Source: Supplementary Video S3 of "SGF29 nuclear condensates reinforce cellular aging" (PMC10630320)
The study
The authors examine how SGF29, a subunit of the SAGA transcriptional coactivator complex that binds the histone mark H3K4me3, is distributed and behaves in cultured human cells, and whether this matters for cellular senescence. They use imaging, purified protein, mutants and genomic assays.

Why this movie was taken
It is a fluorescence recovery after photobleaching (FRAP) test in a live HEK293T cell expressing SGF29 fused to EGFP. Green shows EGFP-SGF29; no other marker is shown. A bright green spot was chosen and bleached with a 488 nm laser pulse, and imaging continued. The dashed circle appears to mark the targeted spot, though the paper does not explain it. Single panel; the printed clock runs from -1 s to 9 s. The methods, written for another cell type, state one image per second. Scale bar 10 µm.

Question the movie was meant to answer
What happens over time to the EGFP-SGF29 signal in the targeted spot after the laser pulse, compared with the rest of the cell?

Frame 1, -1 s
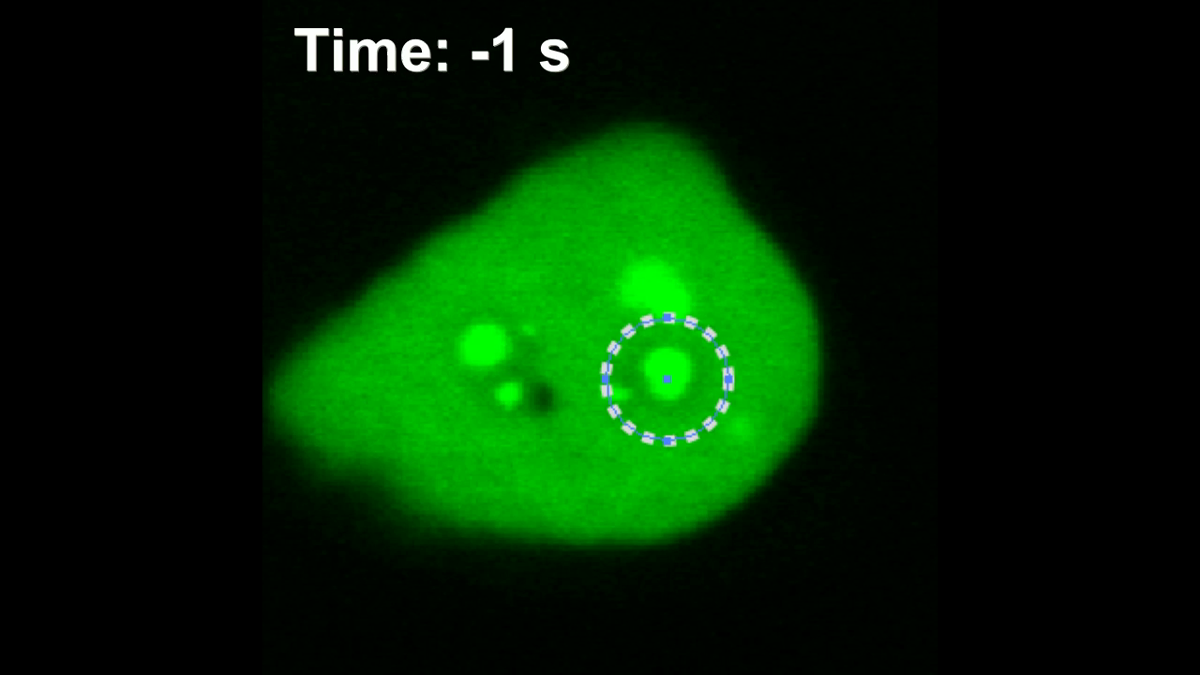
EGFP-SGF29 is in two pools in this living HEK293T cell: a dilute pool spread through the whole outlined body, and several compact foci where the protein is much more concentrated. SGF29 normally works in the nucleus, where its tandem Tudor domain reads H3K4me3 and helps bring SAGA's acetyltransferase to active promoters. With no DNA or membrane marker and no clear nuclear boundary, I can't tell whether the outline is a nucleus or a whole cell, or which compartment holds the foci. The fusion protein is probably overexpressed, which could favour focus formation.

The larger foci are mostly round, as expected if surface tension shapes a liquid-like condensate, though a solid aggregate or a filled vesicle could look similar. One elongated focus near the target may be two touching or merging bodies. The small dark patch excludes the protein and could be a vacuole or a nucleolus.

The cell is still unbleached, and the circled focus is as bright as its large neighbours, although their near-saturated signal hides differences in concentration. The laser will destroy EGFP fluorescence there without removing the protein. Any return of signal would then require unbleached SGF29 to move in, from the surrounding pool or from unbleached parts of the focus, while a locked aggregate would stay dark.

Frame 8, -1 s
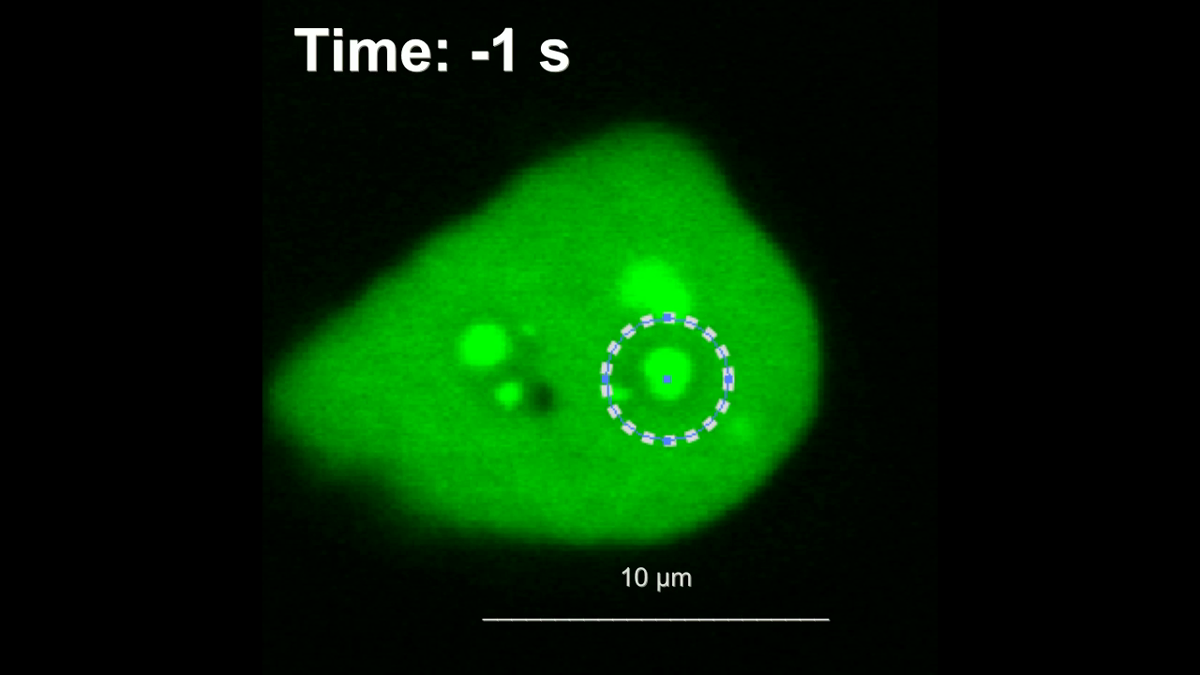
SGF29 has not redistributed here: the clock still reads -1 s and this looks like the same pre-bleach image held on screen, so the unchanged foci are not evidence that they are stable.

The scale bar now gives sizes. The targeted focus is about 1.3 µm across, far larger than a single SAGA complex, so it must gather a great many SGF29 molecules. The outlined body is roughly 16 by 12 µm, which fits a small cell or a large, irregular nucleus and doesn't settle the compartment.

The circle spans about 3.6 µm, so it takes in dilute protein around the focus and part of a small neighbouring focus. Even the dilute part may not refill at once. In U2OS nuclei a bleached patch of plain eGFP refilled within about 1 s, but eGFP-tagged SGF29 took on the order of 10 s, without forming foci, because much of it travels in large complexes and binds chromatin briefly (PMC5599802). Recovery in the focus could therefore report supply from the dilute pool as well as how readily SGF29 enters, leaves and mixes there.

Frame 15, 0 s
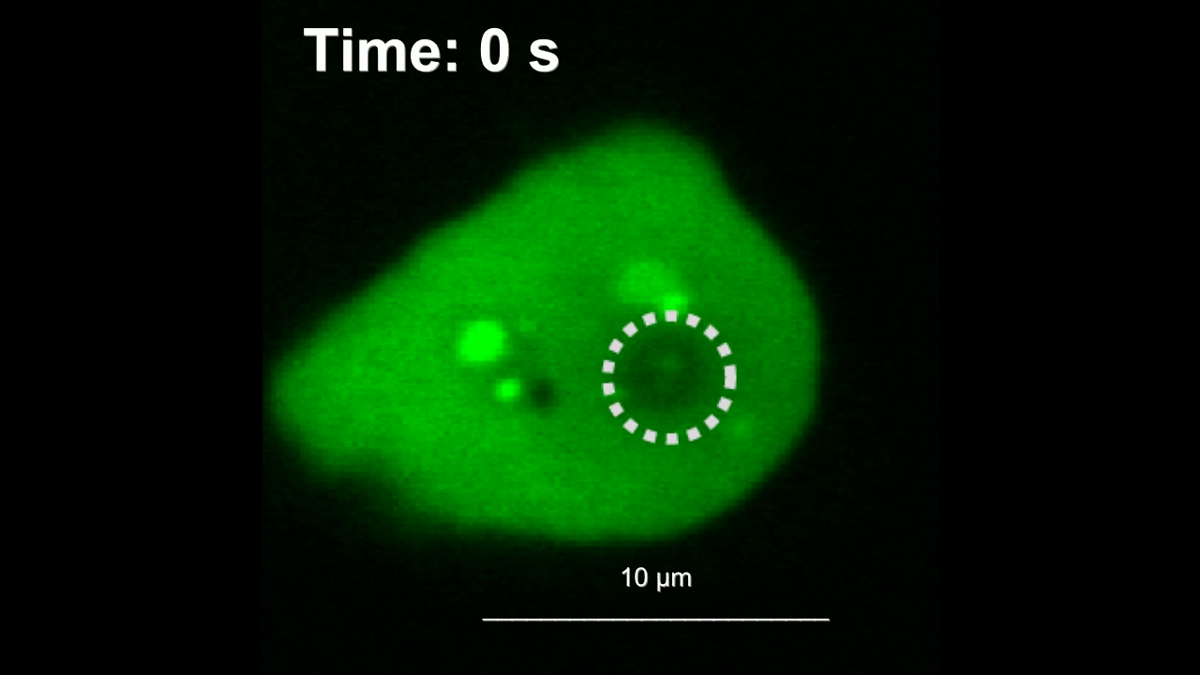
The laser pulse has destroyed most of the EGFP fluorescence in the targeted focus and in the dilute SGF29 around it, leaving a dark zone with only a faint trace of the focus. The SGF29 molecules are probably still there but dark, so this is not evidence that the condensate dissolved.

The loss reaches far beyond the circle. On this display the dilute pool 2 to 4 µm away is about a quarter dimmer than before the pulse, 4 to 6 µm away about a tenth dimmer, and at the tapered end nearly unchanged. Before the pulse the two sides were about equally bright, so the bleach made this gradient. Bleached SGF29 probably diffused out as unbleached molecules moved in during the pulse, though stray laser light could also contribute.

The elongated neighbour, just outside the circle, has dimmed too, and now resolves into a large, weaker body touching a small, brighter one, supporting the two-body reading. The small body lies nearer the target, so distance from the laser alone doesn't explain the difference; the large one may exchange faster with the bleached pool, or a focus shift may contribute. The large distant focus stays at display saturation, while the small foci have lost some signal. Recovery can't be judged from this first post-bleach image.

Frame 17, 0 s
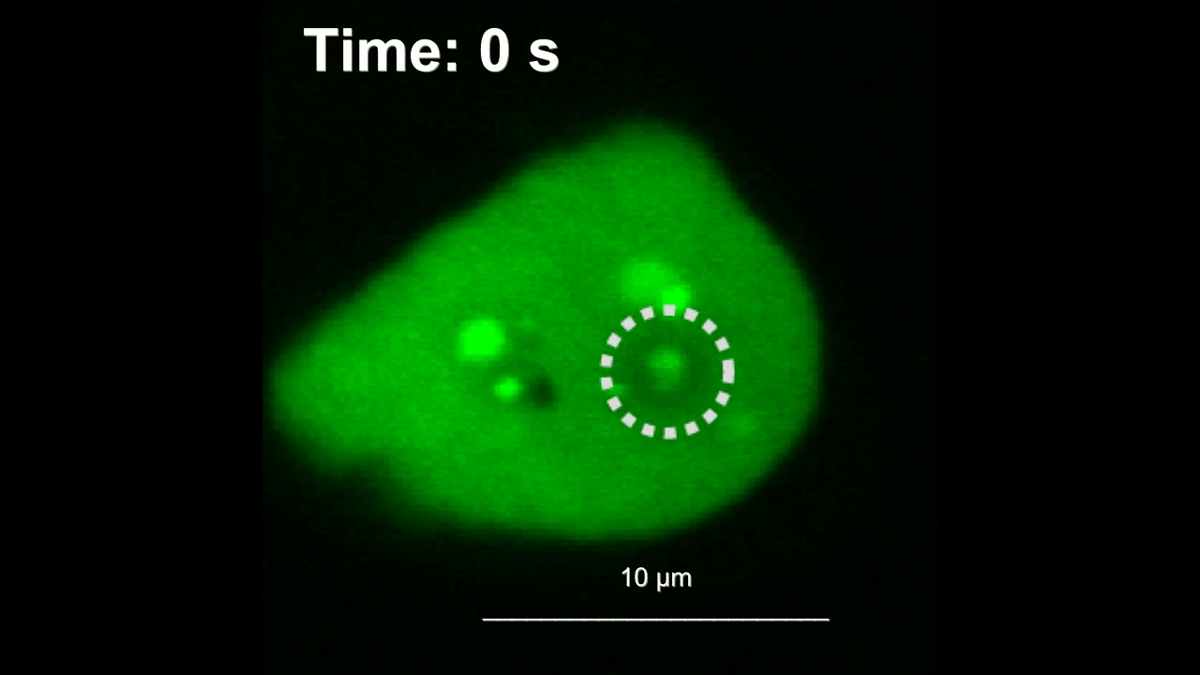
Unbleached SGF29 is already re-entering the targeted focus, which now stands out above the dilute protein around it, though it is still much dimmer than the large untouched focus. The clock still reads 0 s, so this took roughly a second or less. The surrounding dilute pool has partly refilled too, leaving a shallower dim halo. I expected the dilute part to refill first, but the two are recovering together. That is probably because arriving molecules partition into the focus quickly, meaning the bleached body kept its ability to concentrate SGF29 and was not destroyed by the laser.

The returning signal is uneven, strongest on the side facing the paired neighbour and fading on the opposite side, so the focus may not be fully mixed yet. The neighbouring pair has also brightened somewhat. Exchange with the refilling pool could explain this, but so could a slight focus shift, which might contribute to the target's reappearance. Reversible EGFP dark states could add to it as well.

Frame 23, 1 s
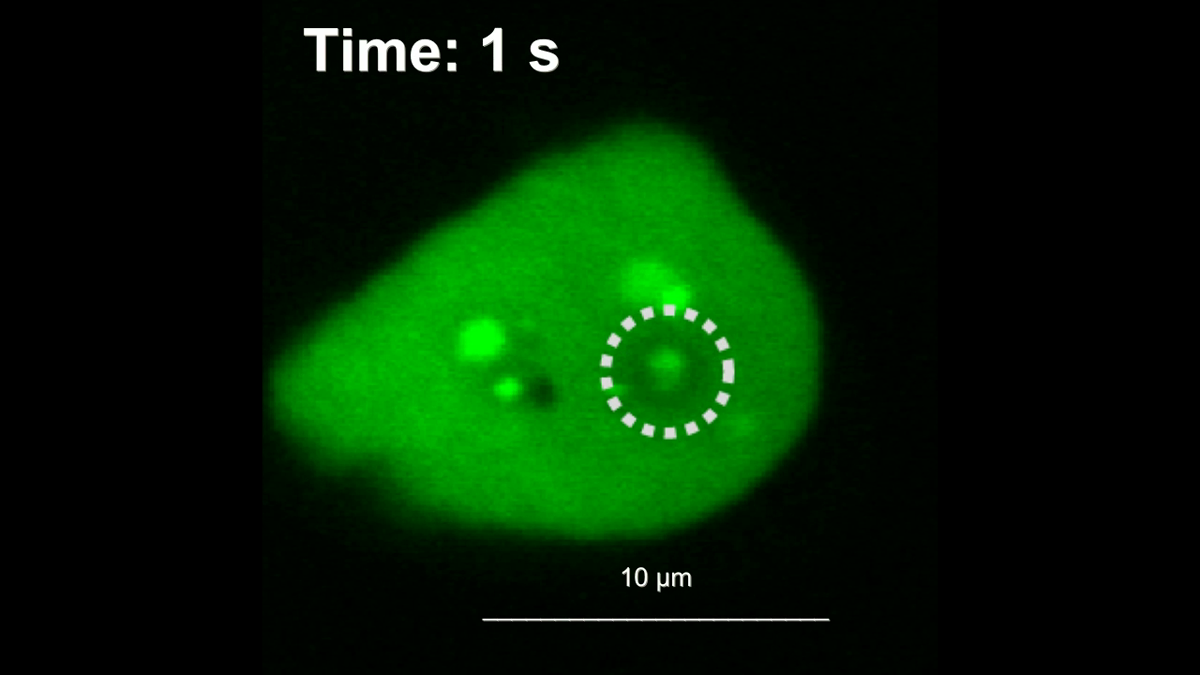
SGF29 shows no further recovery over this interval. The clock has moved to 1 s, but the image, down to its fine grain, appears to be the one already shown at 0 s, so the unchanged focus doesn't mean exchange has stalled. The printed seconds therefore time the recovery only coarsely, and the earlier "roughly a second or less" should be read as approximate.

The held image does still show a dim halo in the dilute SGF29 around the focus. A small protein diffusing freely would usually erase a gap this size in a fraction of a second. If the halo really lasts about a second, dilute SGF29 is probably slowed by riding in large complexes such as SAGA, by brief binding to chromatin if this is the nucleus, or by other partners. Bleached molecules leaving the focus could also help keep it dim. Slow supply from this pool could then limit recovery of the focus, alongside entry and mixing.

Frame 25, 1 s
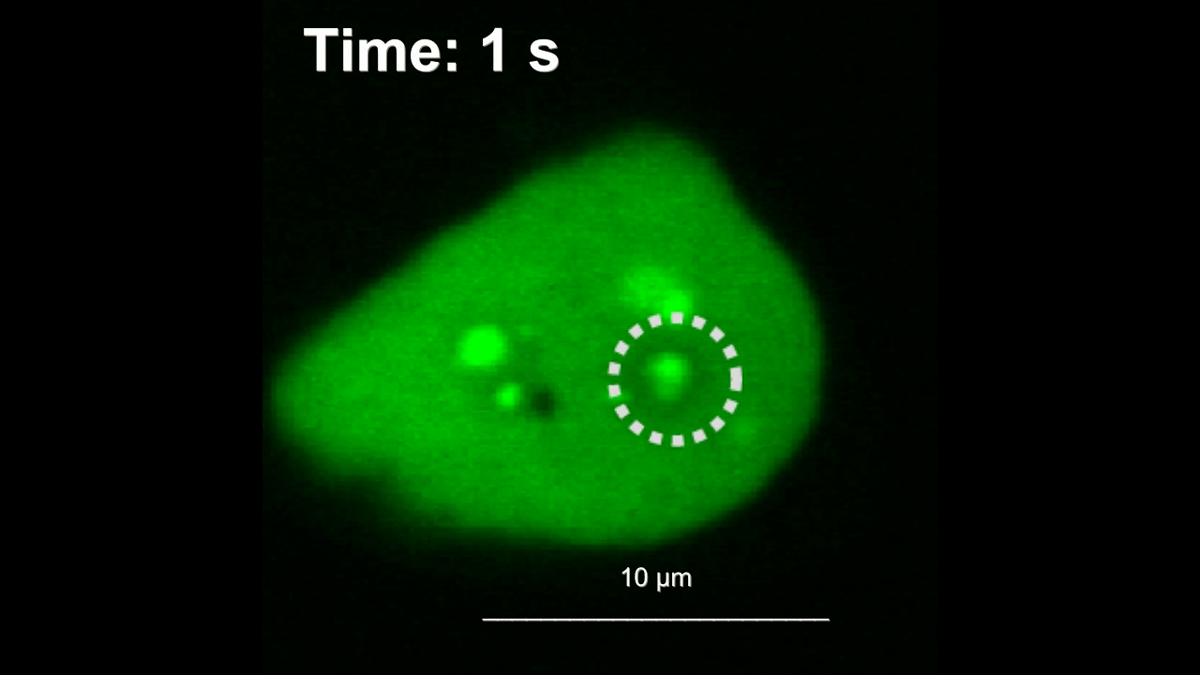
Unbleached SGF29 keeps moving into the targeted focus: its core is now clearly brighter, about level with the small body of the neighbouring pair, though still short of the large untouched focus. The dim halo has become shallower too, so the dilute pool is refilling while the focus draws from it.

The neighbouring pair has not brightened alongside the target; if anything, its larger body looks slightly weaker and more diffuse. That weakens the idea that a shared focus shift produces the target's recovery, and favours real exchange of SGF29 between the condensate and its surroundings. A locked aggregate would not regain signal this fast.

Recovery inside the focus remains lopsided, strongest on the side facing the pair, with a dimmer tail opposite. SGF29 may enter faster than it mixes across the body, or part of the focus may be less mobile. Two unresolved bodies could look the same. The whole cell has shifted slightly, together with its foci, which doesn't explain the brightening.

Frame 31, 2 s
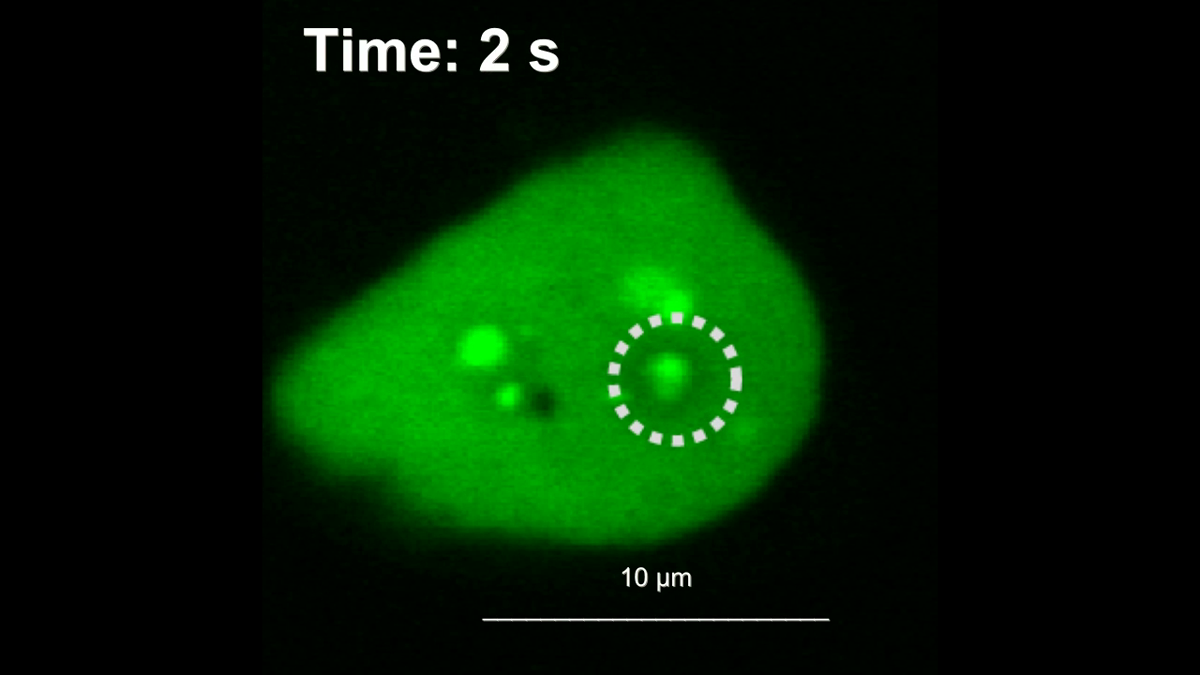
EGFP-SGF29 shows no measurable further recovery over this interval. The clock has moved to 2 s, but the cell outline, foci and fine grain look the same as at 1 s, so this is probably the same image still on screen. The unchanged focus therefore shows neither a plateau nor a trapped, immobile fraction, and the recovery so far could belong to either printed second.

The image does show that SGF29 is not yet evenly mixed through the cell: besides the shallow halo, the dilute pool on the target's side remains dimmer than at the tapered end. Before the pulse these regions were about equally bright, so the bleach caused this wider difference and uneven cell thickness does not explain it. To erase it, unbleached molecules must travel about 10 µm, which can take many seconds for a slowed protein. The difference has already shrunk since the first post-bleach image, because the target's side has brightened and the region between has dimmed slightly, as expected if unbleached SGF29 is spreading across the cell. Because bleached molecules stay in the cell, even a fully exchanging focus should settle somewhat below its starting brightness.

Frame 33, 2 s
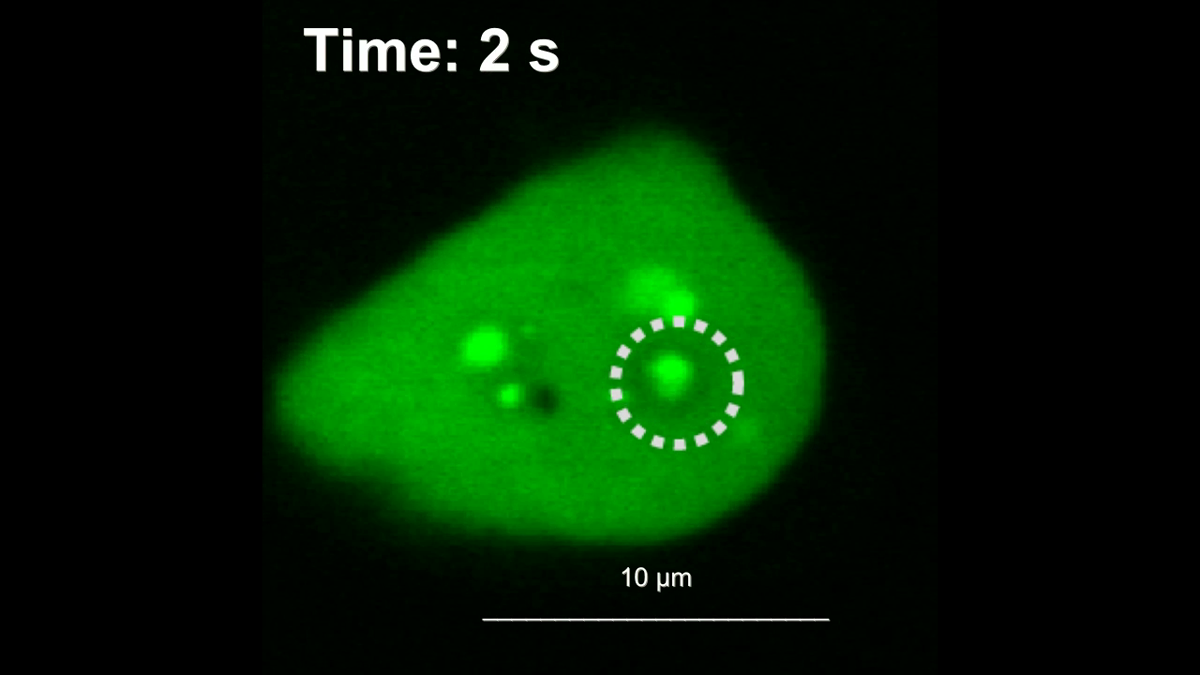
Unbleached SGF29 is still entering the targeted focus and now occupies more of it. The bright core has widened and approaches the large untouched focus in brightness, while the dim tail on the side away from the neighbouring pair has partly filled in. That weakens the idea that the tail is an immobile region. Fluorescent molecules are probably mixing across the body, entering the tail directly from the dilute pool, or both. The signal is returning at the original place, but the bright body is still only about 1.0 µm across, against about 1.4 µm before the pulse by the same measure. Part of that gap is display saturation, which made the unbleached focus look wider. A focus that persisted and swapped bleached molecules for unbleached ones would fill in this way.

The surrounding halo is shallower but still present, so the dilute pool keeps refilling alongside the focus. The small body of the neighbouring pair also looks slightly brighter and sharper this time, so a minor focus shift may add to the gain, though it wouldn't fill the halo. The centre of the core has now reached display saturation, so any further recovery there is hidden.

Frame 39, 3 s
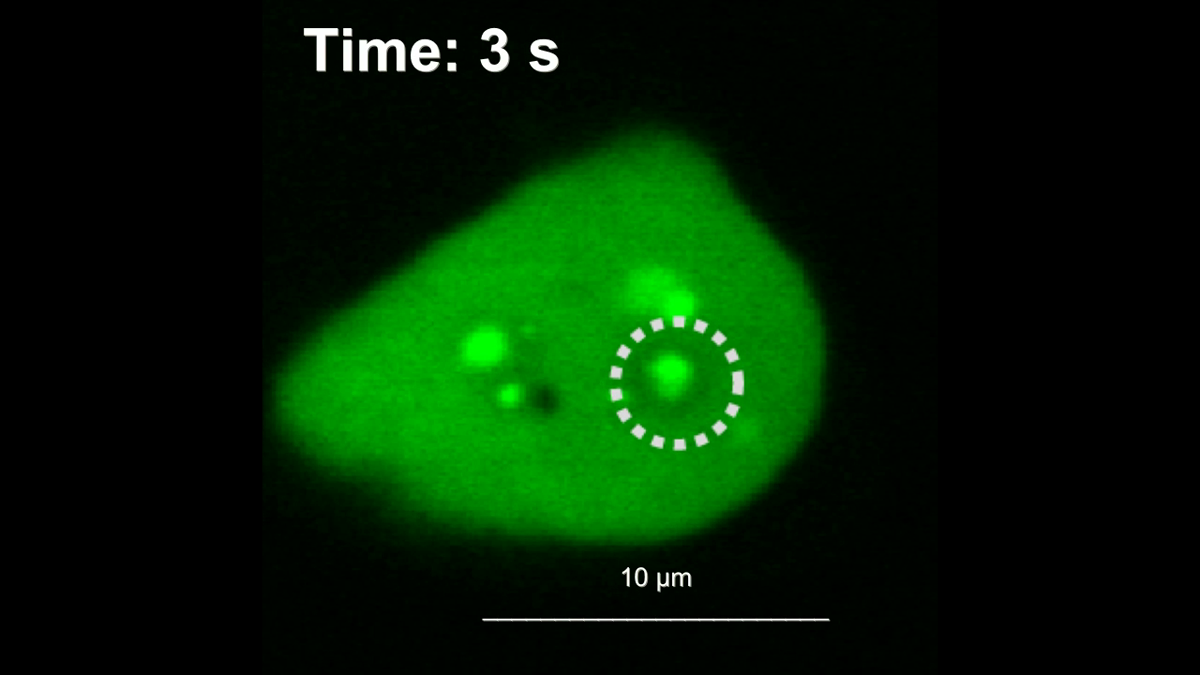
EGFP-SGF29 shows no measurable further exchange over this interval. The clock has moved to 3 s, but the targeted focus, its halo and the fine grain match the previous image, so this is probably the same exposure held on screen. The flat signal is not evidence of a plateau.

By this exposure, taken no more than about 3 s after bleaching, unbleached SGF29 has already restored much of the focus's contrast with the dilute pool. SGF29 molecules therefore probably stay in the focus for only seconds, as expected if many weak, short-lived contacts hold it together. That fits a liquid-like condensate, but fast turnover on a fixed scaffold, such as clustered chromatin sites if this is the nucleus, would recover in the same way. The remaining dim lobe, on the side away from the neighbouring pair, is the part to watch: if it stays dim, some SGF29 there may exchange more slowly, or it may simply be a thinner or separate small body.

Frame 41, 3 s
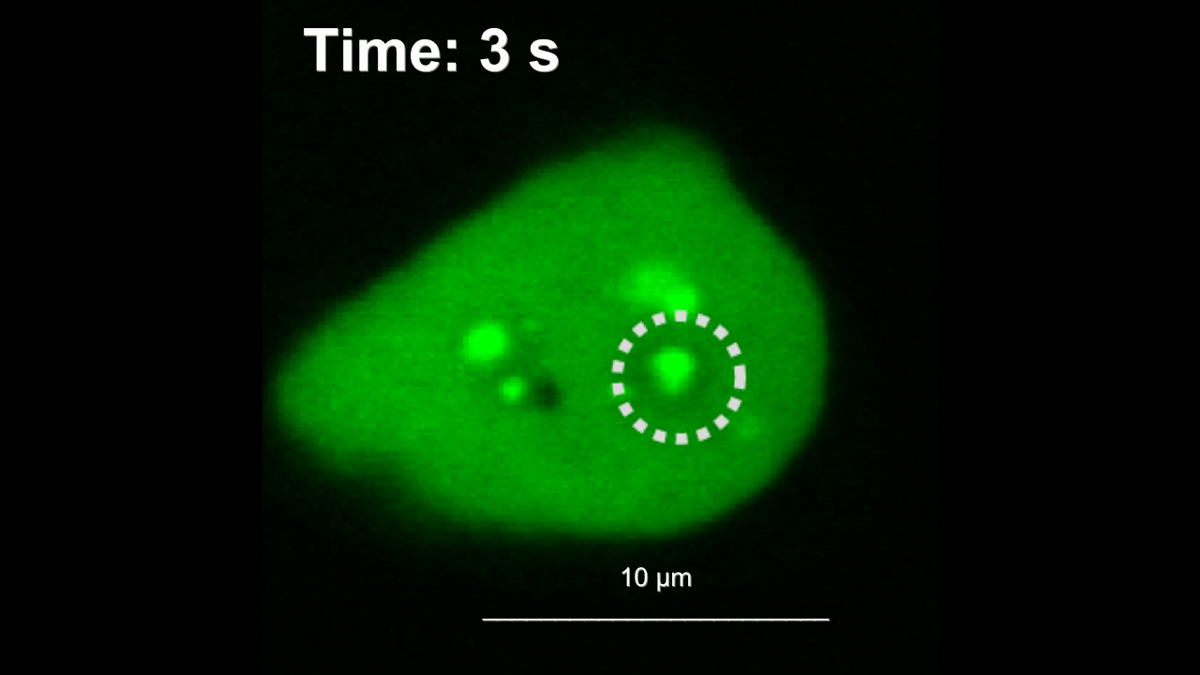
Unbleached SGF29 is still replacing bleached molecules in the targeted focus, though this step is smaller than the earlier ones. The bright core has broadened, and the lobe facing away from the neighbouring pair has filled in further, so that part probably isn't locked. It remains a tapered, dimmer end, so slower mixing or a thinner or separate small body is still possible. The core now approaches the large untouched focus in displayed brightness, where saturation may make recovery look slower and more complete than it is.

The small body of the neighbouring pair looks slightly weaker and less sharp while the target gains, so a shared focus shift is a poor explanation for this step. The cell and its foci have drifted together by a fraction of a micrometre, and the circle has followed.

A shallow dim ring in the dilute SGF29 still surrounds the target, about 13% below the dilute pool farther out. A ring of about 6% was already there before the pulse, and the large untouched focus has a fainter one, so only part of it is left from the bleach. Bleached molecules leaving the focus, and unbleached ones being captured by it, could both help sustain that part.

